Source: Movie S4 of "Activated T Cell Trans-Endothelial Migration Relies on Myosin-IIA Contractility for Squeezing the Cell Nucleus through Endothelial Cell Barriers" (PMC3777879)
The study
The authors delete the motor protein Myosin-IIA (MyoIIA) in activated mouse T cells, using Cre-GFP retrovirus in MyoIIA flox/flox T cells (controls get GFP only), and test what the motor does when T cells leave the blood by crossing endothelium (trans-endothelial migration, TEM) and enter tissues.

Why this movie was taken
It is part of the analysis of T cell crawling on endothelial cells. Dye-labelled control (green) and MyoIIA knockout (red) T cells were mixed 1:1 and perfused into a flow chamber over a monolayer of bEnd.3 mouse brain endothelial cells (grey, phase contrast), under physiological shear flow (2 dyne/cm2). Single panel, fluorescence overlaid on phase contrast, one frame every 15 s for 15 min; clock printed in the frames. Coloured lines are software tracks of each T cell's path, green for control and red for knockout; dots mark tracked cells. In the paper's scoring, a T cell that loses its white phase ring and darkens stepwise has transmigrated. Scale bar 50 µm.

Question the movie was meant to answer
How do control and MyoIIA knockout T cells move on the endothelial monolayer, and do they differ in speed or displacement?

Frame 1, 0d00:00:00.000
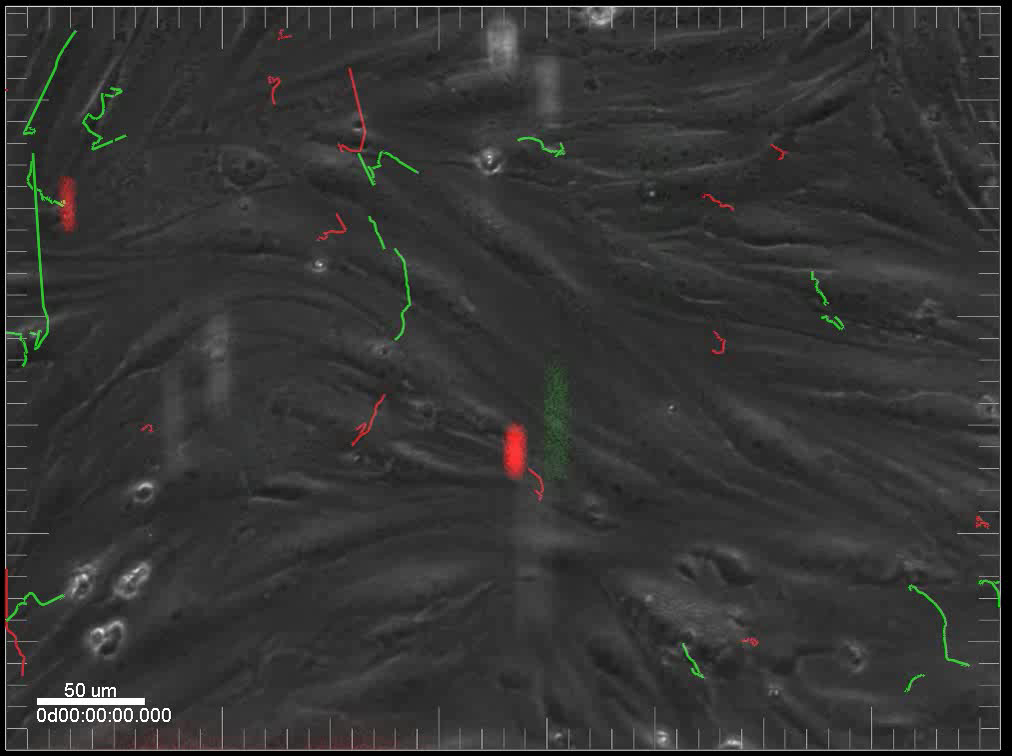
Activated T cells are being carried over a brain endothelial monolayer, the first stage of leaving the blood. In such systems, selectins and chemokine signals slow a T cell, its integrins (LFA-1, VLA-4) then grip endothelial ICAM-1 and VCAM-1 against shear, and it polarises and crawls until it finds a place to cross. Actin polymerisation pushes the front, while Myosin-IIA contracts the cortex, pulls in the rear and helps release old adhesions. Mixing control and MyoIIA-knockout cells exposes both to the same flow and endothelium, so differences in crawling should reflect the motor.

At time zero the system appears to be just before arrest. The few labelled cells, two knockout and one faint control, are smeared into parallel streaks, as are several unlabelled-looking phase bodies, because they travel many micrometres within one exposure; they are in the stream, not firmly attached. No labelled cell sits on the endothelium yet, so the tracks overlaid here are paths still to be made. Their long straight stretches, roughly parallel to the streaks, probably record transport by flow before capture. The elongated endothelial cells form a largely continuous, swirling sheet. The phase-bright round bodies on it carry no visible dye, so they are probably rounded endothelial cells or unlabelled cells.

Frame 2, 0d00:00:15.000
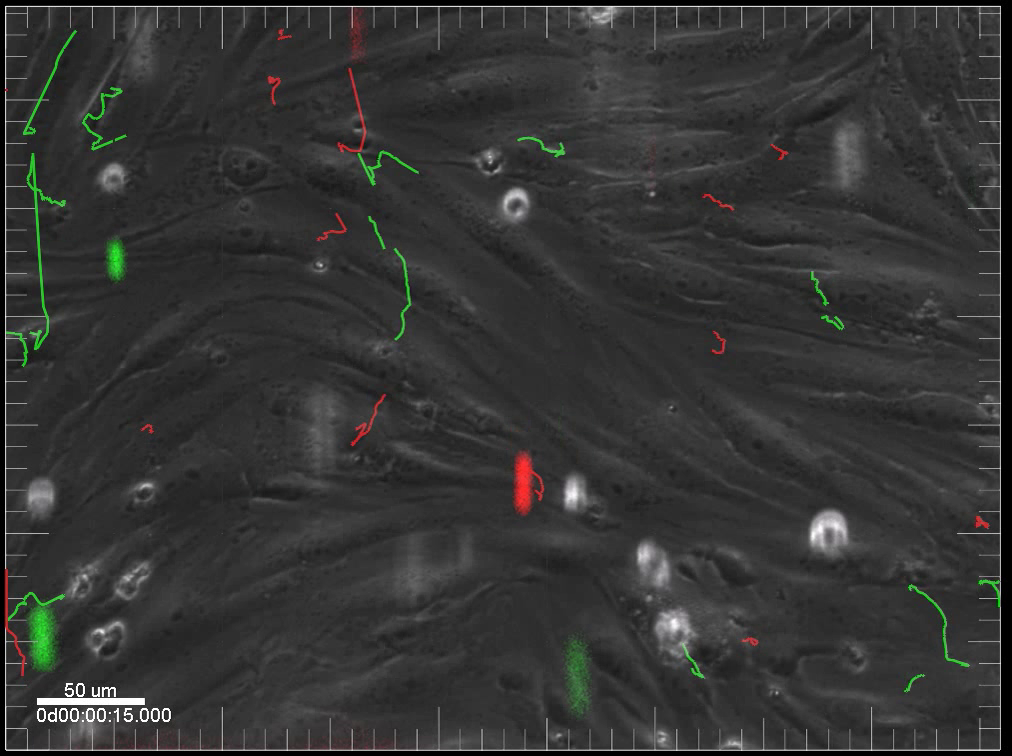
More T cells are now passing close to the endothelium, where drag is lower and adhesion receptors can engage, but no labelled cell has arrested. Several new phase-bright bodies have appeared, some with crisp rings and others only slightly smeared, so these cells are moving more slowly or nearer the surface than the long, faint streaks above. Brief selectin or integrin bonds could be braking them, although slow near-wall flow alone would look similar.

All the clear dye signals, three control and one knockout, are still streaks. Several lie in line with a ringed body along the flow axis, so they are probably the same cells, imaged moments apart in each channel. This refines the earlier note: moving phase bodies that looked unlabelled may be dyed T cells. The older rounded bodies have stayed put, consistent with residents of the monolayer, which is otherwise unchanged. With neither genotype crawling yet, speed and displacement cannot be compared.

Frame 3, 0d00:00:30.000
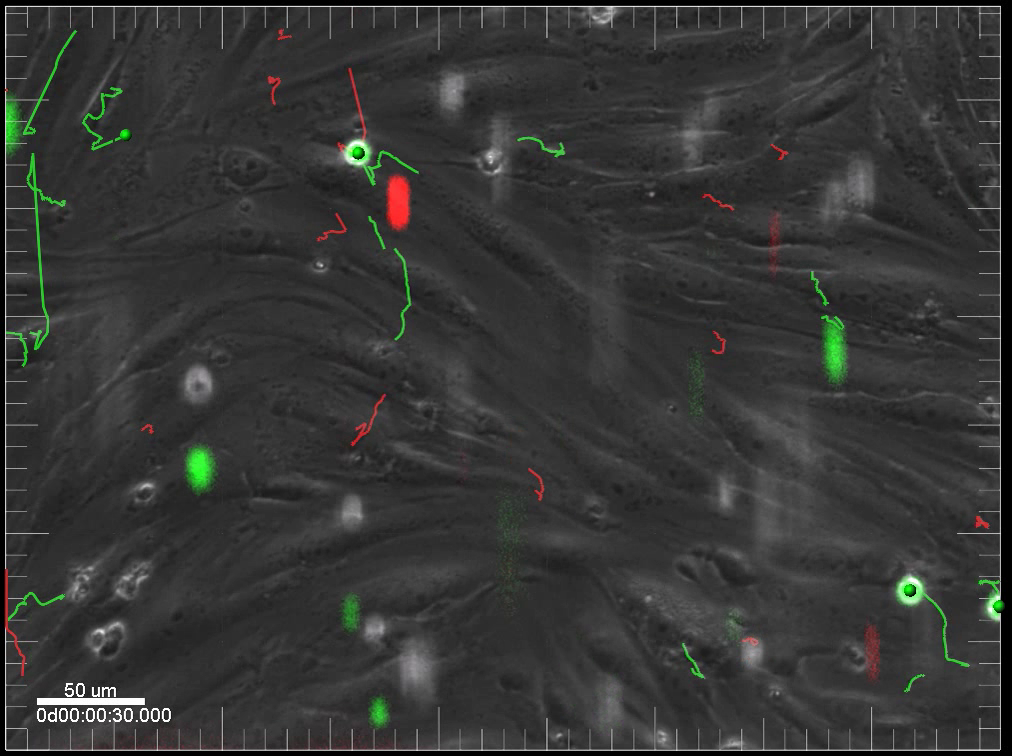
The first control T cells have now arrested on the endothelium. Two are fully in view and a third is at the field's edge, each with a crisp phase ring coinciding with its dye signal, so they held still through both exposures. These sites were empty 15 s earlier, so capture took less than one frame interval. Bonds strong enough to resist 2 dyne/cm2 have formed, probably chemokine-activated LFA-1 or VLA-4 on ICAM-1 or VCAM-1. The cells are still round and phase-bright: they have neither visibly polarised nor crossed.

Knockout cells appear only as streaks, as do several other control cells, so both are still arriving. Three early arrests are too few to infer an adhesion defect. Several ringed bodies seen at 15 s have gone, so they were passing or only weakly held. One arrested cell sits at the start of a long curved track, so that path, at least, probably follows capture rather than recording transport before it, as I first suggested.

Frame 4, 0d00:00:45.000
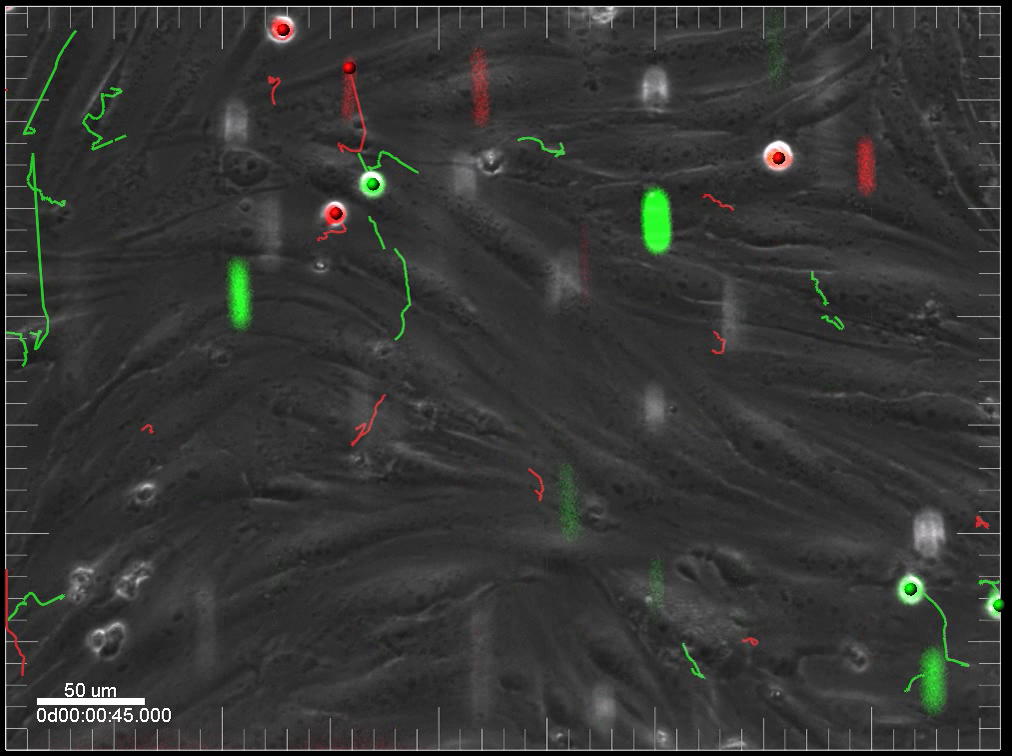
Knockout T cells are now capturing too: three have stopped on the endothelium within one interval, each a round, crisply ringed body with coincident dye. Myosin-IIA is therefore not strictly needed for initial arrest under this shear, as expected if selectin and integrin bonds do most of the catching, though these counts cannot compare efficiency.

The two control cells near the field's edge have held still, but the other has shifted about 16 µm, mostly along the flow axis, while staying round. At over 60 µm/min, this is too fast for ordinary T cell crawling, so it probably rolled, slid or briefly detached and rebound. Its earlier hold was weaker than I implied. No cell has visibly polarised or crossed.

The fourth knockout track begins on a cell still smeared by motion, with no ring, so its long straight first segment probably does record transport before capture, or a software link between different cells. Such segments should not be read as crawling speed.

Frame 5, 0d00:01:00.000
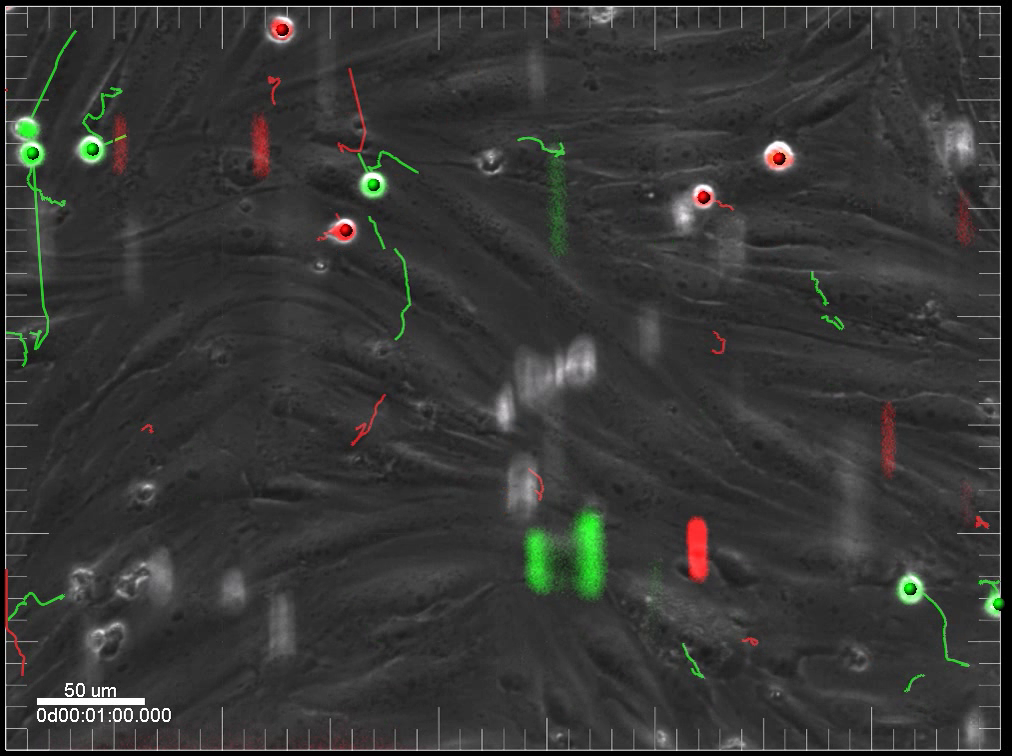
Capture is continuing in both genotypes, and firm adhesion is outlasting first contact. Two tracked control cells and a knockout cell have stopped as round, ringed bodies at sites empty 15 s ago. A third control signal abuts one of the new controls but lacks a clear ring, so its arrest is uncertain. The control that slipped earlier has now held its place, so its bonds have probably strengthened, as expected when integrins engage.

One knockout cell has moved about 9 µm and changed from round to teardrop-shaped, the first clear sign of polarity here. Its pointed process lies to the side, along the path its track will take, so it may be a leading protrusion. It could also be a tail still stuck to the endothelium while shear pushed the body, since about 35 µm/min is fast for crawling. One cell cannot show a Myosin-IIA effect. The other attached cells remain round, and none has crossed.

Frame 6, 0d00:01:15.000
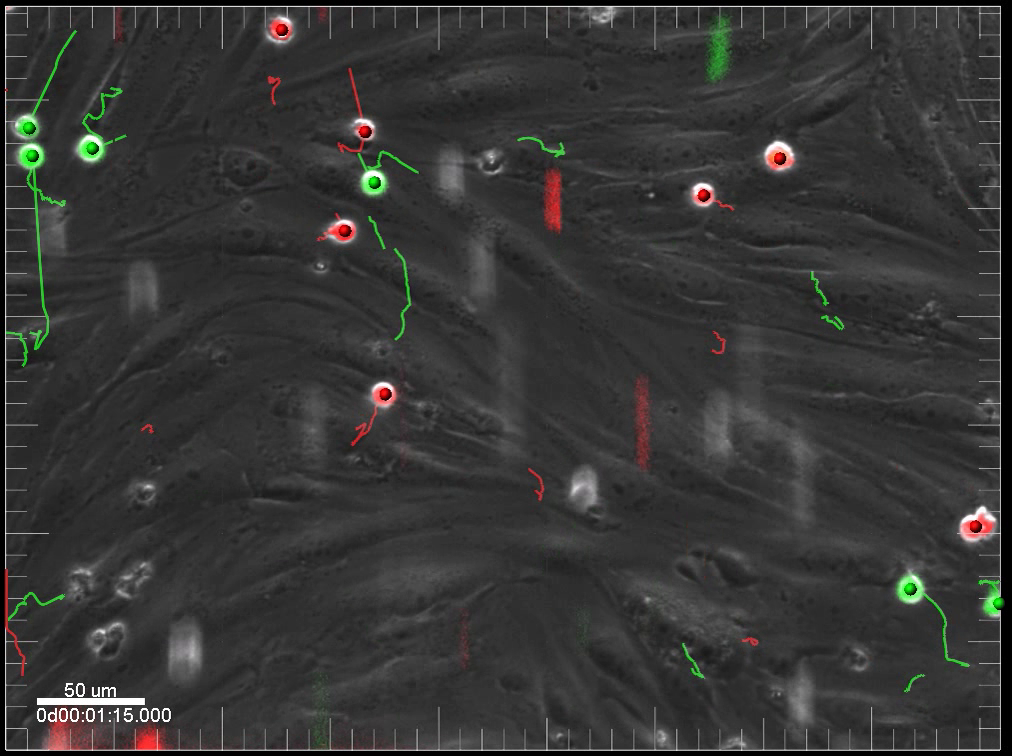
Attached T cells of both genotypes are resisting shear while more knockout cells join them. Three knockout cells have stopped at sites with no attached cell 15 s ago, and the doubtful control now has a crisp ring coinciding with its dye, confirming its arrest. About seven knockout and six control cells are now held, so Myosin-IIA loss does not obviously prevent capture, though this small tally cannot measure efficiency.

Cells already arrested have moved only about a micrometre, suggesting that their integrin bonds are holding but crawling has barely begun. The teardrop knockout cell keeps its process but has almost stopped, so its earlier 9 µm jump was probably a slip or late capture rather than sustained crawling. One newly caught knockout cell is already lobed, perhaps protruding early, or two cells touching. Another sits at the end of a straight track segment, supporting transport or a linking error there. No cell has lost its ring, so none has visibly crossed.

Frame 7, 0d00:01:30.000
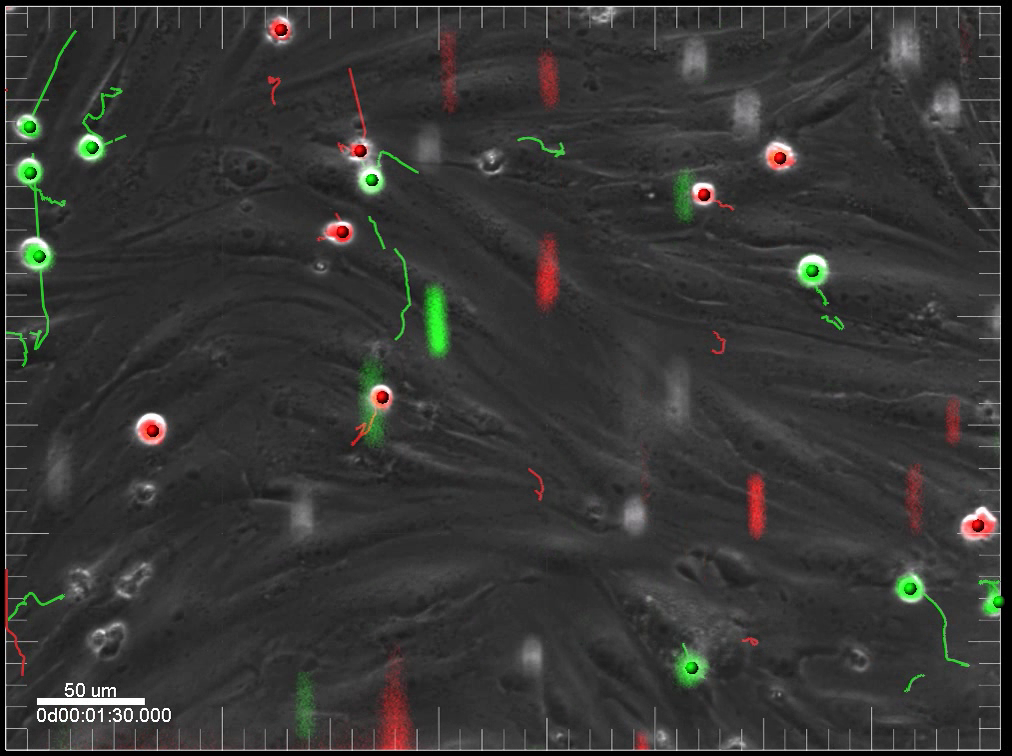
Capture is still outpacing crawling, and some bonds are still yielding to shear. A knockout cell and two control cells have arrested as round, ringed bodies at sites empty 15 s ago. A third control signal is compact but has no clear ring. It has only just arrived, so the phase image probably missed its stop; this should not be read as crossing.

One knockout cell has shifted about 9 µm, mostly along the flow axis, to lie beside an attached control. At about 36 µm/min, this is probably a slip to new bonds. Near the field's edge, a control has either slipped about 7 µm or been swept about 46 µm downstream and replaced; the track permits the longer jump. Early slippage thus occurs in both genotypes.

Another knockout and a control have moved about 2 µm, perhaps the start of crawling. Most other held cells barely moved, and none has visibly crossed.

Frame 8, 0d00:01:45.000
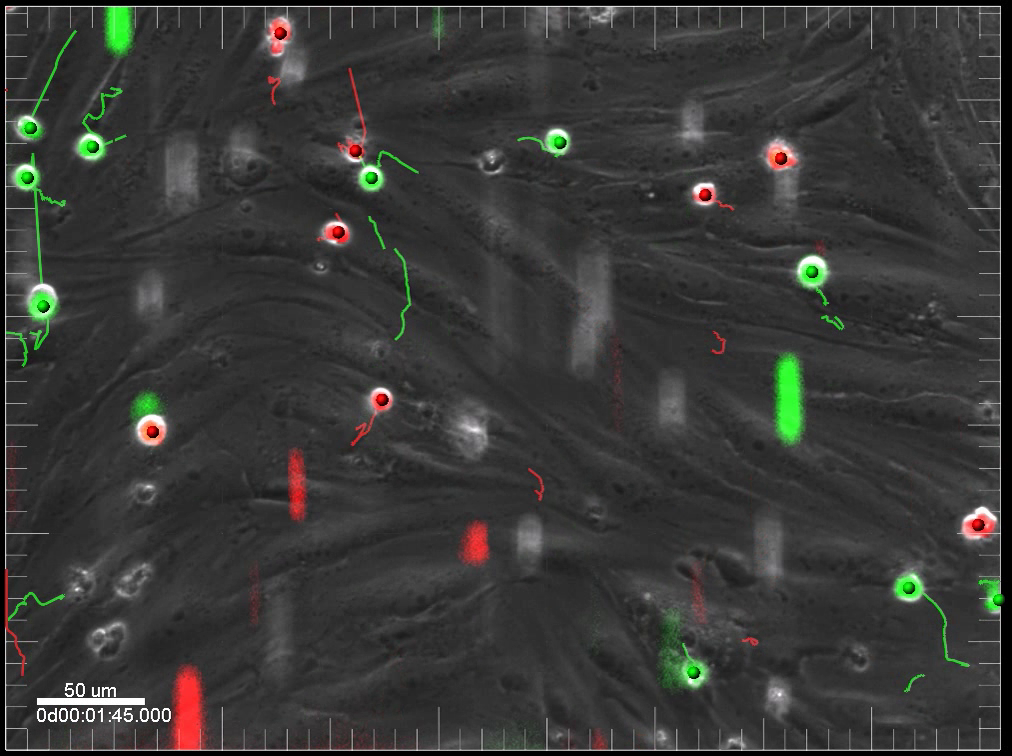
Arrest continues while one control cell fails to hold against shear. A new control has stopped as a round, ringed body at a site empty 15 s ago. The control near the field's edge has moved about 23 µm farther downstream at over 90 µm/min, still round and with its dye displaced downstream of its ring. Its path favours the longer jump suggested earlier: its bonds are probably breaking and re-forming as it rolls or slides.

Slower shape changes suggest that some cells are beginning to polarise. The teardrop knockout cell has moved about 2 µm toward its process, which makes a leading protrusion likelier than a stuck tail. Another knockout cell has acquired a dyed lobe on its downstream side, either a protrusion or a second cell touching it. The knockout cell that slipped beside a control has a patchier ring, perhaps from spreading; one frame cannot establish crossing. Most other cells hold within 1–3 µm.

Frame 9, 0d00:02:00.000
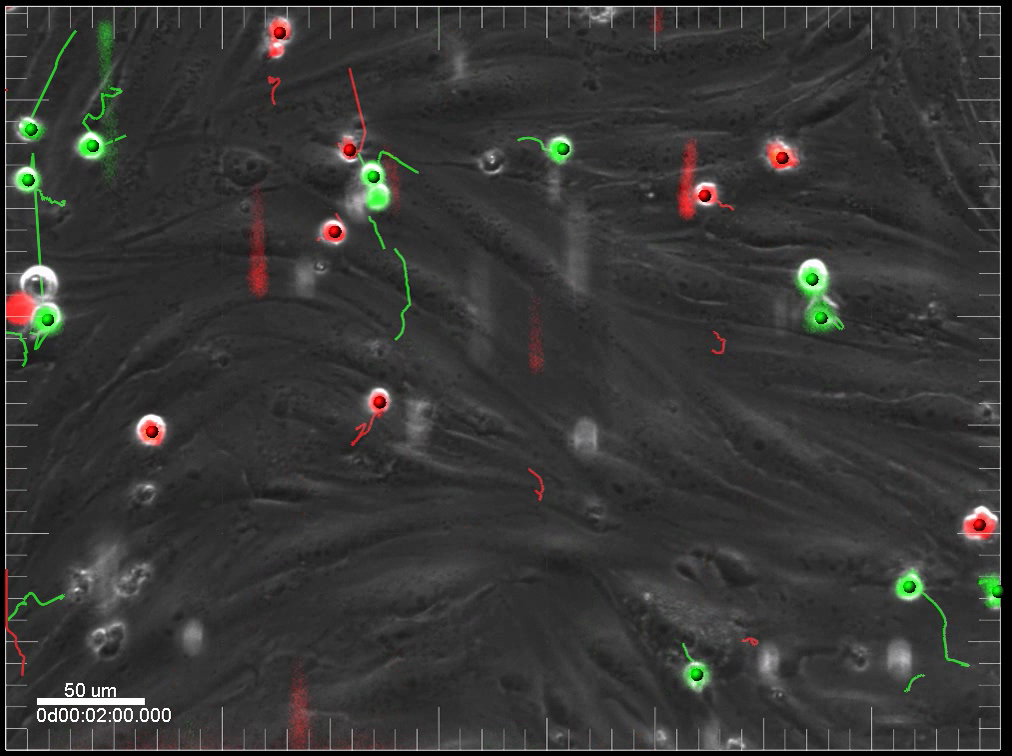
Fresh bonds are slowing the control cell that was slipping near the field's edge: after the earlier 23 µm jump it has moved only about 7 µm farther downstream, and its dye and ring now coincide. Integrin engagement probably explains the braking, though it has not yet stopped fully.

At the opposite edge a control only partly in view has spread a dim, ringless lobe upstream of its body, probably an actin-driven front, since drag would push it the other way.

Control cells are still arriving, two of them right beside arrested controls, which may have helped catch them. One has an irregular phase edge and the other no clear ring, but both are too recent to count as spreading or crossing. They may have stopped between the phase and dye exposures. A ringed body without matching dye also lies just upstream of the slipping cell, with a knockout signal displaced nearby, so that cell may still be moving.

Most held cells of both genotypes have shifted only 1–3 µm, compatible with early crawling. One knockout has a star-shaped outline, probably short protrusions without directed movement yet. No loss of Myosin-IIA function can be read from this.

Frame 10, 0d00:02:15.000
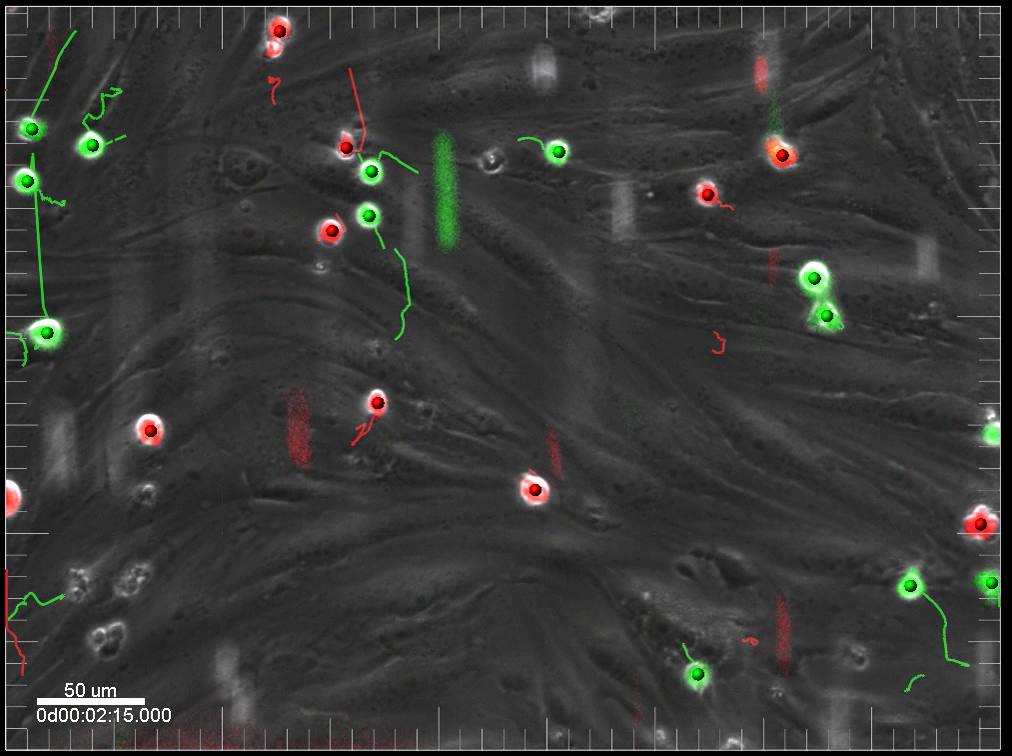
Directed crawling has probably begun in one control. The cell partly in view at the field's edge has moved about 5 µm, mostly upstream, into the dim lobe it had spread, over 20 µm/min for this one interval. Shear cannot drive that, so its front is probably pulling on integrin bonds.

Elsewhere flow is still testing new bonds. The unringed control beside an arrested control now lies about 9 µm downstream with a crisp ring matching its dye, so it was indeed newly arriving, not crossing. The control near the other edge has slid another 6 µm or so downstream at roughly 25 µm/min. It is now broader and pointed on one side, perhaps spreading or being strained against its remaining bonds.

A knockout cell has arrested as a round, ringed body at a site empty 15 s ago. The ringed body and knockout signal near the slipping control have gone, confirming that the cell was moving. A round knockout now farther downstream at that edge could be the same cell, about 90 µm on, or a new arrival.

Most held cells of both genotypes moved only 1–3 µm, and the star-shaped knockout keeps its lobes without travelling. No cell has visibly crossed, and no difference between the genotypes can be judged yet.

